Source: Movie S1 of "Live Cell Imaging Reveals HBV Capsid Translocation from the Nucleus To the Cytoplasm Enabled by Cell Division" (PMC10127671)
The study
The authors express HBV core protein (Cp), the subunit of the viral capsid, in Huh7 human liver carcinoma cells and follow its location over time in fixed and live cells, comparing wild-type Cp with assembly mutants.

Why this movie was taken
It is the wild-type, assembly-competent case. Cells were transfected with Cp carrying NeonGreen in its surface spike (Cp-NG), together with untagged Cp, so that mixed fluorescent capsids can form. The single channel, shown in grey, is Cp-NG; there is no separate nuclear or membrane marker. One panel, one frame every 30 min, imaging begun 4 h after transfection. Clock in hours; no scale given. Any arrows or outlines are the authors' annotations.

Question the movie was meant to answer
Where in the cell is Cp-NG over about three days, and does its distribution between nucleus and cytoplasm change, and if so when and how?

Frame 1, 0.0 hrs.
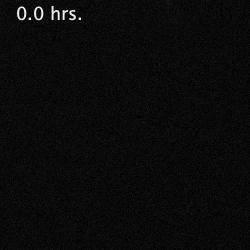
Huh7 liver carcinoma cells have been given genes for the hepatitis B core protein, Cp, and at this point none has made enough Cp-NG to detect. Even strongly brightened, the frame holds only noise and compression texture, so neither cells nor nuclei can be located. That fits the timing: imaging began 4 h after transfection, when plasmid DNA must still reach the nucleus and be transcribed, and the protein must be translated and its NeonGreen must mature. The darkness therefore sets a baseline but does not show that Cp is absent.

From other work, Cp forms dimers in the cytoplasm, and 120 of them typically close into an icosahedral capsid. Assembly depends steeply on concentration. The arginine-rich C-terminal tail carries nuclear import signals and has been implicated in export and RNA binding; phosphorylation and assembly alter how exposed it is. Untagged Cp probably relieves crowding by the NeonGreen on the spikes, letting mixed capsids form.

The experiment asks which compartment Cp occupies as it accumulates, and whether that changes over three days. Cp-NG reports total tagged protein, so brightness alone cannot separate dimers from capsids, and nuclei will have to be inferred from cell shape and signal contrast.

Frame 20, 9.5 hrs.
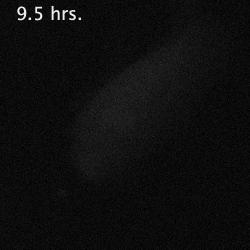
One Huh7 cell has begun to accumulate Cp-NG. A faint haze at 5 h (about 9 h after transfection) becomes a recognisable elongated cell by 6.5 h and brightens steadily to 9.5 h, so new fluorescent protein is outpacing its loss. The delay fits transcription, translation and NeonGreen maturation.

Cp-NG is diffuse, with no dark nucleus and no foci in the cell body. The middle is somewhat brighter, which could mean early nuclear Cp or simply a thicker part of the cell; without a nuclear marker, the frames cannot decide. Diffuse signal would fit dimers or scattered capsids.

Most of the cell's apparent travel is movement of the whole field. A small speck, visible from about 1 h, and a separate very faint patch beside it cross the field together at a fixed spacing before the cell is bright enough to see, and the cell follows the same path. The cell tip still comes closer to the speck from 6 to 9.5 h, through real advance or because its thin front becomes bright enough to detect. The speck's early appearance argues against a Cp assembly; a transfection complex or autofluorescent debris is likelier.

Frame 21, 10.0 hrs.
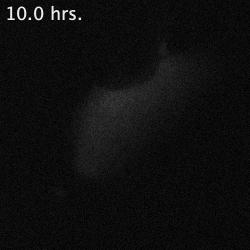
The Huh7 cell has pulled in one flank within half an hour. The long, nearly straight side becomes a concave arc, while a corner near the cell's middle and a narrow spike toward its far end stay close to where the old edge lay. A membrane hanging between two attachment points would curve this way, so actomyosin tension has probably drawn in a stretch that lost its adhesions, leaving the spike as a retraction fibre. The opposite, rounded tip and the speck beyond it barely move, so this is a change of shape and not migration.

Cp-NG also looks brighter, most of all in the broad cell body just inside the retracted flank. The cell's summed signal rises only about 14%, no faster than in the half hours around it, so synthesis continues at its earlier pace and the visible jump mostly reflects a thicker cell holding its protein in a smaller area; it should not be read as nuclear import. The signal remains diffuse, with no foci and no distinct nuclear outline.

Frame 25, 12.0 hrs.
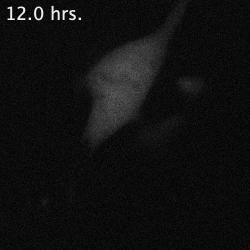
The Huh7 cell pulls itself together, abruptly at the end. Until 11.5 h it stays broad and faint, while Cp-NG brightens along one flank, as a rounded patch at 11.0 h and a crescent at 11.5 h. By 12.0 h the patch is gone and the cell is a compact body with a long tapering tail, covering about 40% less area. A thickened or folded margin probably explains the patch better than capsid assembly.

The smaller footprint concentrates existing Cp-NG: summed signal rises only about 6%, so the sudden brightening is not faster synthesis, although refocusing may also have sharpened the cell. A thin dim arc now crosses the body and separates a rounded lobe from the rest, with both sides similarly bright. Sudden contraction with such an arc could be mitotic rounding, the arc being chromosomes that exclude Cp-NG or an early cleavage plane; a nuclear border or a fold is also possible. Faint patches beside the cell lie where its broad flank had been, so they are probably material left on the substrate as it retracted.

The speck does not follow the retreating tip, so this cell does not carry it.

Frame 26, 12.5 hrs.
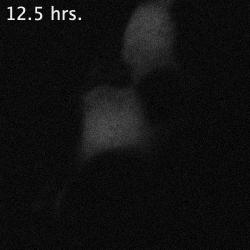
The Huh7 cell has probably just divided: two Cp-NG-containing bodies now lie where one compact cell was, and they are moving apart along its long axis. The upper is oval and tapers to a faint point aimed at the corner of the lower, squarish one. That point could be a last thread of cytoplasm or a stretched cell contact; the frames do not show whether it is continuous. The split falls near the dim arc of 12.0 h, so that arc was more likely a chromosome plate or forming cleavage plane than a nuclear border or fold.

The two bodies are almost equally bright, and the part of them inside the field holds most of the signal the single cell had, as expected if sisters share one cell's Cp-NG. The compact cell at 12.0 h is a fair candidate for the mitotic stage, since half an hour is enough for anaphase and cytokinesis. No chromosomes or furrow are resolved, so two touching transfected cells pulling apart remain possible.

Below, the lower cell's edge bows inward and a thin fibre trails from its corner, suggesting traction on remaining adhesions. Cp-NG stays diffuse in both, with no clear nucleus or foci, so the separation says nothing yet about nuclear transport.

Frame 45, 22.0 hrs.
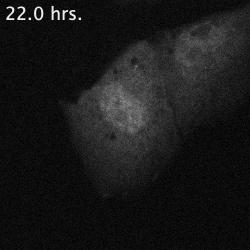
Cp-NG is now concentrated in what is almost certainly the nucleus of the lower Huh7 cell: a sharply bounded oval about 1.8 times as bright as the cytoplasm around it, with rounded darker patches inside that are probably nucleoli. The neighbour has a similar but weaker, patchier region with two dark voids. A faint central brightening by about 17 h is stronger by 19 h and distinct by 20.5 h. Sharper focus from 19.5 h helps reveal it, so onset cannot be timed exactly. The oval's clear edge argues against cell thickness alone. Import of Cp through its C-terminal signals, with retention perhaps by RNA binding, would explain it; dimers and capsids remain indistinguishable. Substantial Cp-NG stays cytoplasmic, excluded from small round holes, probably vacuoles or lipid droplets.

First, both cells spread and flattened, becoming dimmer as their contents thinned, then pressed together along a thin dark border. Re-spreading after separation favours daughter cells. From 13.0 to 16.0 h, bright round or ring-like bodies appear and vanish along the edges of both cells, at a different place almost every half hour. They are probably blebs or folds of the re-spreading margin; none lasts as a capsid focus would be expected to.

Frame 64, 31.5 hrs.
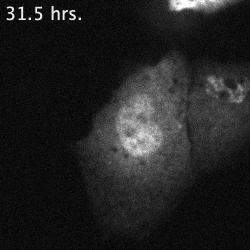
The left-hand Huh7 cell, the lower one in earlier notes, keeps making Cp-NG and sends it into nucleus and cytoplasm in nearly fixed proportion. From 22.0 to 31.5 h the nucleus brightens about 1.7-fold and the cytoplasm around it about 1.6-fold. The nuclear-to-cytoplasmic ratio rises from about 1.8 to just under 2 by 23 h, then stays there, so the nucleus stands out more because total Cp grows, not because its share keeps rising. Import and retention therefore seem balanced against export, whether of dimers or of capsids, with no sign of saturation yet. Darker nucleoli and a mottled nucleoplasm stand out by 28.5-30 h, although sharper focus contributes. The nucleus also enlarges by roughly a quarter in outline and changes from oval to indented by 31.5 h, probably as the cell's shape or orientation changes.

The neighbour's Cp-NG is distributed differently: from 23.5 h it condenses into a bright mesh around large dark voids. The mesh forms within the nucleus-like region seen at 22.0 h and surrounds two voids already present there, so Cp gathering around nucleoli in the nucleus is the simpler reading; a perinuclear network around vacuoles remains possible.

The left-hand cell extends a tapered protrusion by 30 h, then shortens it. A far brighter body, probably a higher-expressing cell, enters nearby from 25 h.

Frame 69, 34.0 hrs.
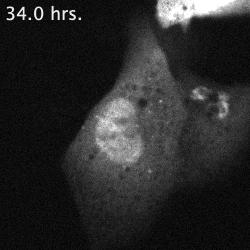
Cp-NG stays concentrated in the left-hand cell's nucleus at about twice the level of the cytoplasm around it, with no clear gain or loss over these 2.5 h, so import and retention are probably close to balancing export and loss. The nucleus shifts toward the outer flank, and its indentation largely smooths into an oval, so that notch was a reversible deformation. Dark nucleoli still exclude Cp-NG.

The cell sends a tapering protrusion toward the much brighter cell. A faint thread spans the gap at times, suggesting contact through thin processes, though its owner is unclear. The dark border with the neighbour fades along its upper part from 32.5 h, perhaps because the cells overlap.

Small cytoplasmic puncta become more noticeable from 33 h. They could be Cp clusters or vesicles; 30-min sampling cannot follow them.

In the neighbour, the mesh draws together into two ring-like groups around the voids. No continuous nuclear outline surrounds it, which leaves perinuclear vesicles possible, but no other nucleus-like area can be seen in that cell. Cp condensing around nucleoli therefore remains at least as likely.

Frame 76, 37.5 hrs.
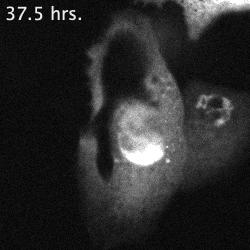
Cp-NG is abruptly redistributed within the left-hand cell as its nucleus is strongly deformed. The nucleus is already kidney-shaped by 35 h. At 36.5 h its signal extends irregularly past the upper pole and its inner border blurs, which could mean a fold, a herniation or a leak. By 37.5 h a very bright crescent fills the lower pole while the rest is dimmer, so the near-steady state I described at 34 h has ended. Half an hour is too short for synthesis alone to explain this; compression or folding could concentrate Cp-NG, as could local clustering of Cp or capsids.

The cell reshapes just as fast. Its outer flank pulls in and a slit opens at 37 h; by 37.5 h a thin arm encloses a large dark space, much of it outside the cell beforehand. The arm may be wrapping around an unlabelled cell; a vacuole is less likely. The cytoplasm below the nucleus also brightens, through contraction or nuclear leakage. The neighbour's mesh closes into a ring without comparable brightening, arguing against an illumination change.

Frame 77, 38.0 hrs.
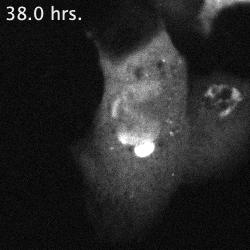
The left-hand Huh7 cell's nucleus has abruptly lost most of its diffuse Cp-NG contrast. The sharply bounded nucleus of 37.5 h is now a vague area barely brighter than the surrounding cytoplasm, with a short curved strip along one side that may be remaining nuclear rim. Half an hour is fast for degradation, so a nuclear-envelope rupture that let Cp-NG mix into the cytoplasm is a likely explanation, perhaps after the preceding deformation. However, the cytoplasm does not clearly brighten and is dimmer below, so spreading, flattening or a focal shift may contribute.

Not all Cp-NG disperses. The crescent shrinks to a compact, very bright oval bulging from the lower pole beside a smaller patch, probably a Cp-rich herniation or a cluster of capsids or aggregates; the signal cannot distinguish these.

The cell has also filled the gap and slit with Cp-NG-containing cytoplasm, leaving a concave edge between two tapered corners, so the space was probably outside the cell. The neighbour keeps its mesh, so the loss is specific to this cell.

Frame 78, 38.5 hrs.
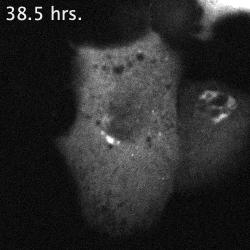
The left-hand cell has now reversed its Cp-NG distribution: the probable nucleus is a dim, soft-edged area, darker than the cytoplasm around it. The cytoplasm has become more even and brighter, clearly so below the nucleus. This supplies the cytoplasmic gain missing at 38.0 h and strengthens the case for release through a ruptured envelope, although the cell has also changed shape and sharper vacuoles suggest a focal shift.

Mixing alone would tend to equalise the compartments. A darker nucleus suggests that chromatin excludes Cp-NG, that a resealed envelope keeps out capsids, or that export now outpaces import; the signal cannot decide.

The very bright oval is gone, leaving a short beaded strip along the nuclear border, probably the remains of the smaller patch. The oval may have burst or dispersed, which would favour a herniation over a stable aggregate, but it could have left focus. The neighbour keeps its mesh, so the reversal remains specific to this cell.

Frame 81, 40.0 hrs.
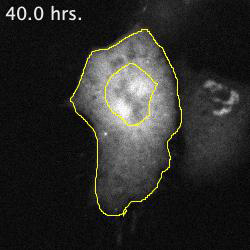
The left-hand Huh7 cell regains nuclear Cp-NG contrast, first gradually and then abruptly as it contracts. The central dark area holds about 0.6 times the surrounding cytoplasm's signal at 38.5 h, 0.8 at 39.0 h and 0.9 at 39.5 h, when the authors outline the nucleus. By 40.0 h the outlined nucleus is about 1.2 times as bright as the cytoplasm next to it, with two bright patches separated by darker areas, perhaps nucleoli or condensing chromatin. Re-import through a resealed envelope could explain the gradual part and would argue against chromatin simply excluding Cp, as I suggested at 38.5 h; shifting focus may contribute.

The final jump is less certain. The cell's lower part narrows and shortens in the same half hour, leaving thin retraction fibres, and cytoplasm around the nucleus brightens too, while the cell's summed signal hardly changes. Contraction, possibly the start of mitotic rounding, therefore thickens and concentrates the cell body, so contrast may overstate any transfer. The neighbour does not brighten, making an illumination change unlikely.

Before this, the bright strip on the nuclear border shrinks to a streak at 39.0 h and faint spots at 39.5 h, consistent with dispersal of a Cp-rich remnant, although it may have left focus.

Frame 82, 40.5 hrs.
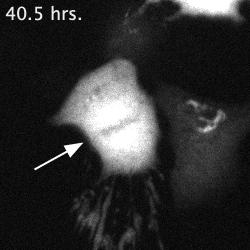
The left-hand Huh7 cell has probably entered mitosis and lined up its chromosomes at metaphase. It draws in sharply, leaving retraction fibres and patches of attached material below, as in mitotic rounding, although a tapered corner stays anchored. The distinct nucleus is gone. In its place, a straight band low in Cp-NG, marked by the authors' arrow, crosses the bright cell centre. The band stops short of both margins, which fits a metaphase plate seen edge-on better than a boundary between two cells; without a DNA marker, a fold remains possible.

Envelope breakdown would let nuclear and cytoplasmic Cp-NG mix, while packed chromosomes exclude most of it. The intense zones beside the band are partly saturated and probably reflect cell thickness, so they do not show spindle binding or faster synthesis.

The contraction at 40.0 h now looks like early mitosis, so the bright, patchy nucleus then probably owed more to rounding than to re-import. The slower recovery from 38.5 to 39.5 h came before the contraction and may still have been re-import.

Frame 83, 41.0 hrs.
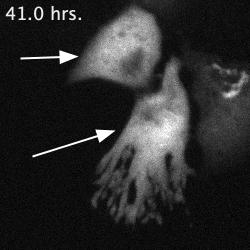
The Huh7 cell has divided, which confirms that the dark band at 40.5 h was a metaphase plate and rules out a fold. Within half an hour its chromosomes separated and a furrow cut the cell along that plane; anaphase itself fell between frames. Two Cp-NG-containing daughters, each marked by an arrow, now face each other across a narrow gap, with faint material that could be the last intercellular bridge.

Each daughter has an irregular area low in Cp-NG on the side toward its sister, clearer in the upper one. This is probably the re-forming nucleus, where compact chromatin still excludes Cp-NG and import has not refilled it. If much of the Cp is in capsids, the new envelope could keep them out, but the signal cannot show this.

Both daughters inherit abundant Cp-NG. The lower one re-spreads along the retraction fibres, filling them into branched extensions, and flattening probably explains the dimming. The neighbour's displacement shows that the field also shifted, so not all the apparent movement is migration.

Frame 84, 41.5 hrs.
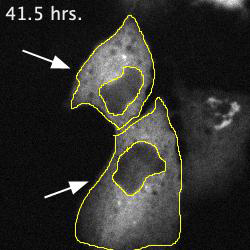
Both Huh7 daughters have rebuilt large interphase nuclei that hold less Cp-NG than the cytoplasm. The small, vague dark areas of 41.0 h are now broad, lobed regions with clear borders, outlined by the authors. Envelope reassembly, chromatin decondensation and cell flattening probably account for this growth, although sharper focus helps define the edges.

Because the nuclei have expanded without filling with Cp-NG, compact chromatin alone explains its exclusion less well than I suggested at 41.0 h. Import may be slow to restart, or much of the Cp may be in capsids that the new envelope keeps out. Remaining nuclear signal could be Cp-NG or overlying cytoplasm.

The lower daughter has re-spread, merging its branched extensions into a continuous sheet, and both daughters dim, probably because they are thinner. Each has small bright puncta beside its nucleus, either Cp clusters or vesicles. The daughters are now closely apposed; the neighbour's displacement again indicates a field shift, while its mesh persists.

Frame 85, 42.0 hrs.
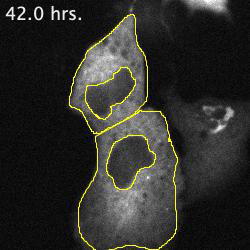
Both Huh7 daughters still keep their nuclei low in Cp-NG as they settle against each other as interphase cells. An hour after the first frame showing division, each nucleus remains a lobed, clearly bordered region with even, dim signal and no visible refilling. The upper nucleus becomes more indented, probably following its cell's change of shape.

From its predicted size, a Cp-NG dimer is probably too large to diffuse quickly through nuclear pores, so slow or weak import could maintain this difference without capsids. Capsids held in the cytoplasm would look the same.

The daughters widen their contact: the upper one spreads cytoplasm into the concave outer flank, while the lower one's pointed corner beside the junction becomes a blunt shoulder. The border is now long and straight, consistent with adhesion and renewed spreading.

Cytoplasmic Cp-NG stays brightest on the side of each nucleus away from the sister, probably where the cell is thicker. One sharp punctum remains in the lower daughter; the others have dispersed, moved or left focus.

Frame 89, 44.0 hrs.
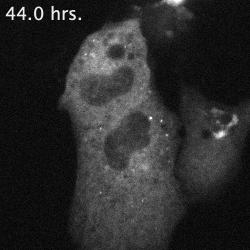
Both daughters still keep Cp-NG mostly cytoplasmic three hours after division appeared, with clearly bordered nuclei and no obvious refilling. In other cells, import generally resumes soon after the envelope reseals, so a brief restart delay is now a weaker explanation. Cp held in capsids, masked import signals or export outpacing import remain possible.

The upper nucleus is deeply kidney-shaped at 42.5-43.0 h, with bright cytoplasm filling its cleft; both the cleft and the brightness then lessen. This was probably a reversible deformation by a thick perinuclear region, perhaps around the centrosome and Golgi. A large Cp-NG-excluding vacuole appears nearby at 43.5 h and persists.

Cytoplasmic puncta become more numerous, and their positions differ every half hour, suggesting mobile vesicles or Cp clusters. As the lower daughter fills its narrow waist, the sisters' border becomes hard to see, probably through tight apposition or overlap; without a membrane marker, renewed cytoplasmic continuity cannot be excluded.

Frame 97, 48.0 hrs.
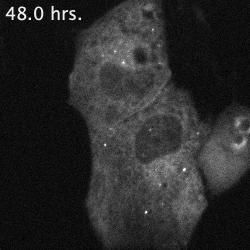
Seven hours after division appeared, both daughters still hold Cp-NG mainly in the cytoplasm, so this is a sustained distribution rather than a post-mitotic delay. Their nuclei remain darker with no clear filling, the lower one at about 0.6 of the signal around it. Contrast weakens in the upper daughter, but its cytoplasm dims as the cell spreads, so thinning or overlying cytoplasm explains this as well as slow import would. The lower nucleus rounds from a bilobed shape into a smooth oval by 47.5-48.0 h, probably as it relaxes.

A distinct curved border reappears between the sisters at 48.0 h, arguing against the renewed cytoplasmic continuity I left open at 44.0 h. Bright puncta keep changing position, and a faint one over the lower nucleus may lie above or below it.

The neighbour retracts its upper corners by 46.0 h, briefly appears joined to the lower daughter at 46.5 h, then is again separated by a dark line. Its body brightens as it compacts, probably through thickening. Its mesh resolves into two partial rings, each around one dark void. No separate nucleus is visible in this cell, so the rings could be Cp condensed around two nucleoli or Cp-NG around vesicles; the frames do not settle it.

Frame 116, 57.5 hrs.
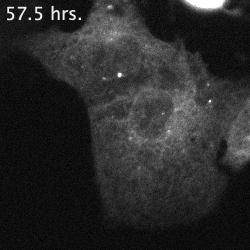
Both daughters still keep Cp-NG mainly cytoplasmic more than 16 h after division appeared, with nuclear contrast that fluctuates and is somewhat weaker by the end. The lower nucleus holds about 0.55-0.6 of the signal around it at 49.5-52.5 h, fades to about 0.8 at 55.5-56.0 h, when its outline blurs, is clearly dark again at 57.0 h and stands near 0.7 at 57.5 h. The upper nucleus has lost much of its outline. Slow import is possible, but recovery within an hour of the faintest frames favours changing focus, thickness and overlap, as the cytoplasm dims with spreading. Neither nucleus becomes brighter than its cytoplasm, so the earlier nuclear enrichment has not returned.

A brighter rim borders the lower nucleus, probably thicker perinuclear cytoplasm, though Cp-NG near the envelope is possible. The upper daughter draws out a tapered protrusion, and the two nuclei end closer together, with the sisters probably overlapping. Sparse puncta persist and keep changing position without obviously accumulating.

The neighbour overlaps the lower daughter by 49.5 h, bears bright patches on its edge at 53.5 h, then rounds and brightens sharply at 54.0-54.5 h before dimming again. Its rings cannot be seen while it is round. Contraction or mitotic rounding could do this; no chromosome plate or division is visible, and part of the cell lies outside the field.

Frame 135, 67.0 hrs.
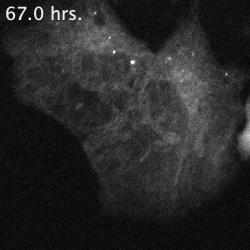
Both daughters still keep Cp-NG mainly cytoplasmic 26 h after division appeared, and neither regains the nuclear enrichment seen before mitosis. The lower nucleus fades and sharpens repeatedly: it is clearly darker than its cytoplasm at 59.0 and 62.0 h, nearly lost at 64.0 h, a crisp dark oval at 65.5 h and softer by 67.0 h. That weakens the slow-import reading I left open at 57.5 h; changing focus, thickness and overlap explain the fluctuations better. Continued exclusion fits cytoplasmic capsids or weak net import of dimers.

Cp-NG brightens on the lower nucleus's outer side, probably in thicker perinuclear cytoplasm. The upper daughter turns its tapered protrusion into a broad lamella, while the lower draws out a new point, opening a notch between them from 62.0 h. Dark patches between the nuclei are probably thin cytoplasm or vacuoles. A few bright puncta persist and move, without obvious accumulation, so large visible Cp clusters are not building up here.

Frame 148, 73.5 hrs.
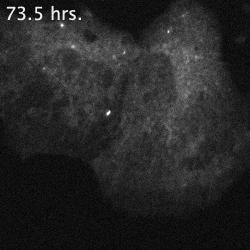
Both daughters end the movie with Cp-NG mainly cytoplasmic, 32.5 h after division appeared. The lower daughter's nucleus is a dark oval at 68.0 and 70.0 h, still darker than its cytoplasm at 72.5 h and softer at 73.5 h, within the earlier fluctuation. The upper nucleus also stays dim, though its outline is hard to separate from neighbouring dark patches.

The brightest punctum sits beside the upper nucleus until about 71 h, then moves down between the two nuclei by 73.5 h. Its persistence suggests one durable body, perhaps a lysosome or Cp aggregate, on a slow path. The lower daughter broadens its pointed protrusion into a blunt lobe. Brief bright arcs near the brighter neighbour, at 69.5 h and around a dark round area at 72.5 h, are probably folds or thickened cytoplasm at the contact.

In this lineage, Cp-NG therefore went from diffuse to nuclear, then to lasting cytoplasmic residence. Nuclear contrast had already reversed at 38.5 h and partly recovered by 40.0 h, so mitosis may not have been the only release, but the lasting exclusion begins with division. Capsids held in the cytoplasm would explain the persistence. Size alone may not exclude them: native HBV capsids are small enough for nuclear pores, but immature ones are halted at the nuclear basket (PMC2813275), and NeonGreen on the spikes may hinder passage further. Weak net import or active export of Cp remains possible.

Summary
Huh7 cells make core protein (Cp) in the cytoplasm. Cp can be imported through its C-terminal signals, and its dimers assemble into capsids as concentration rises. Cp-NG was undetectable at 0 h and became visible as diffuse signal by about 6.5 h. The cell contracted at 12.0 h and was two equally bright bodies at 12.5 h, probably through division. By 19-22 h the left-hand cell had concentrated Cp-NG in the probable nucleus, outside the nucleoli; from 23 to 34 h the nucleus stayed about twice as bright as the cytoplasm while both brightened. Between 35 and 38.5 h that nucleus deformed, formed a bright pole and lost its contrast, becoming darker than the cytoplasm without loss of total signal; envelope rupture is probable but unproven. Contrast partly recovered by 39.5 h and was positive again at 40.0 h as the cell contracted. It reached apparent metaphase at 40.5 h and had divided by 41.0 h. Its daughters rebuilt nuclei with about half the cytoplasmic signal by 41.5 h and kept Cp-NG mainly cytoplasmic to 73.5 h. Capsids retained in the cytoplasm, weak net import or active export could explain this.

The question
Largely answered for one lineage. Cp-NG is first diffuse, then enriched in the nucleus (clear at 22.0 h) while much remains cytoplasmic, then mainly cytoplasmic. The lasting change comes with division: the outlined nucleus is brighter than adjacent cytoplasm at 40.0 h, and the daughters' nuclei are at about half the cytoplasmic level at 41.5-42.0 h. It was preceded by a transient loss and reversal of contrast at 38.0-39.0 h. Nuclear enrichment has not returned by 73.5 h, although contrast then fluctuates. In the assembly-defective companion movie, nuclear enrichment is also lost at division, but the daughters look broadly even, without sharply dark nuclei; this fits a role for assembly in exclusion, from one cell each. The movie lacks a nuclear marker and cannot distinguish dimers from capsids. In fixed HuH7 populations, Cp also moves from nucleus to cytoplasm as time and concentration increase, and blocking CRM1 export keeps it nuclear (PMC8545122), so division need not be the only route.

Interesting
1. The nucleus loses Cp-NG contrast by 38.5 h, two hours before apparent metaphase, after deforming and forming a bright pole, then partly regains it. Rupture and repair under a Cp-rich load is possible; a focal shift contributes. I am fairly confident of the loss, less of the recovery and cause. Image Cp-NG with a lamin marker, a nuclear-import reporter and a DNA marker every few minutes.

2. Nuclear enrichment follows the probable 12.5 h division within about 7-10 h, but not the 41.0 h division in 32.5 h. Cp was far less abundant the first time, so its state, such as assembly or phosphorylation, may have changed in between. Confidence is moderate. Compare mutants and expression levels, and photobleach nuclei to measure import.

3. The neighbour holds a bright mesh around two voids for a day while the left-hand cell changes. The mesh forms within a nucleus-like region and no other nucleus is visible, so Cp condensed around nucleoli is plausible; perinuclear vesicles are an alternative. The structure is clear, its identity uncertain. Use lamin, nucleolar and lysosome markers with correlative electron microscopy.

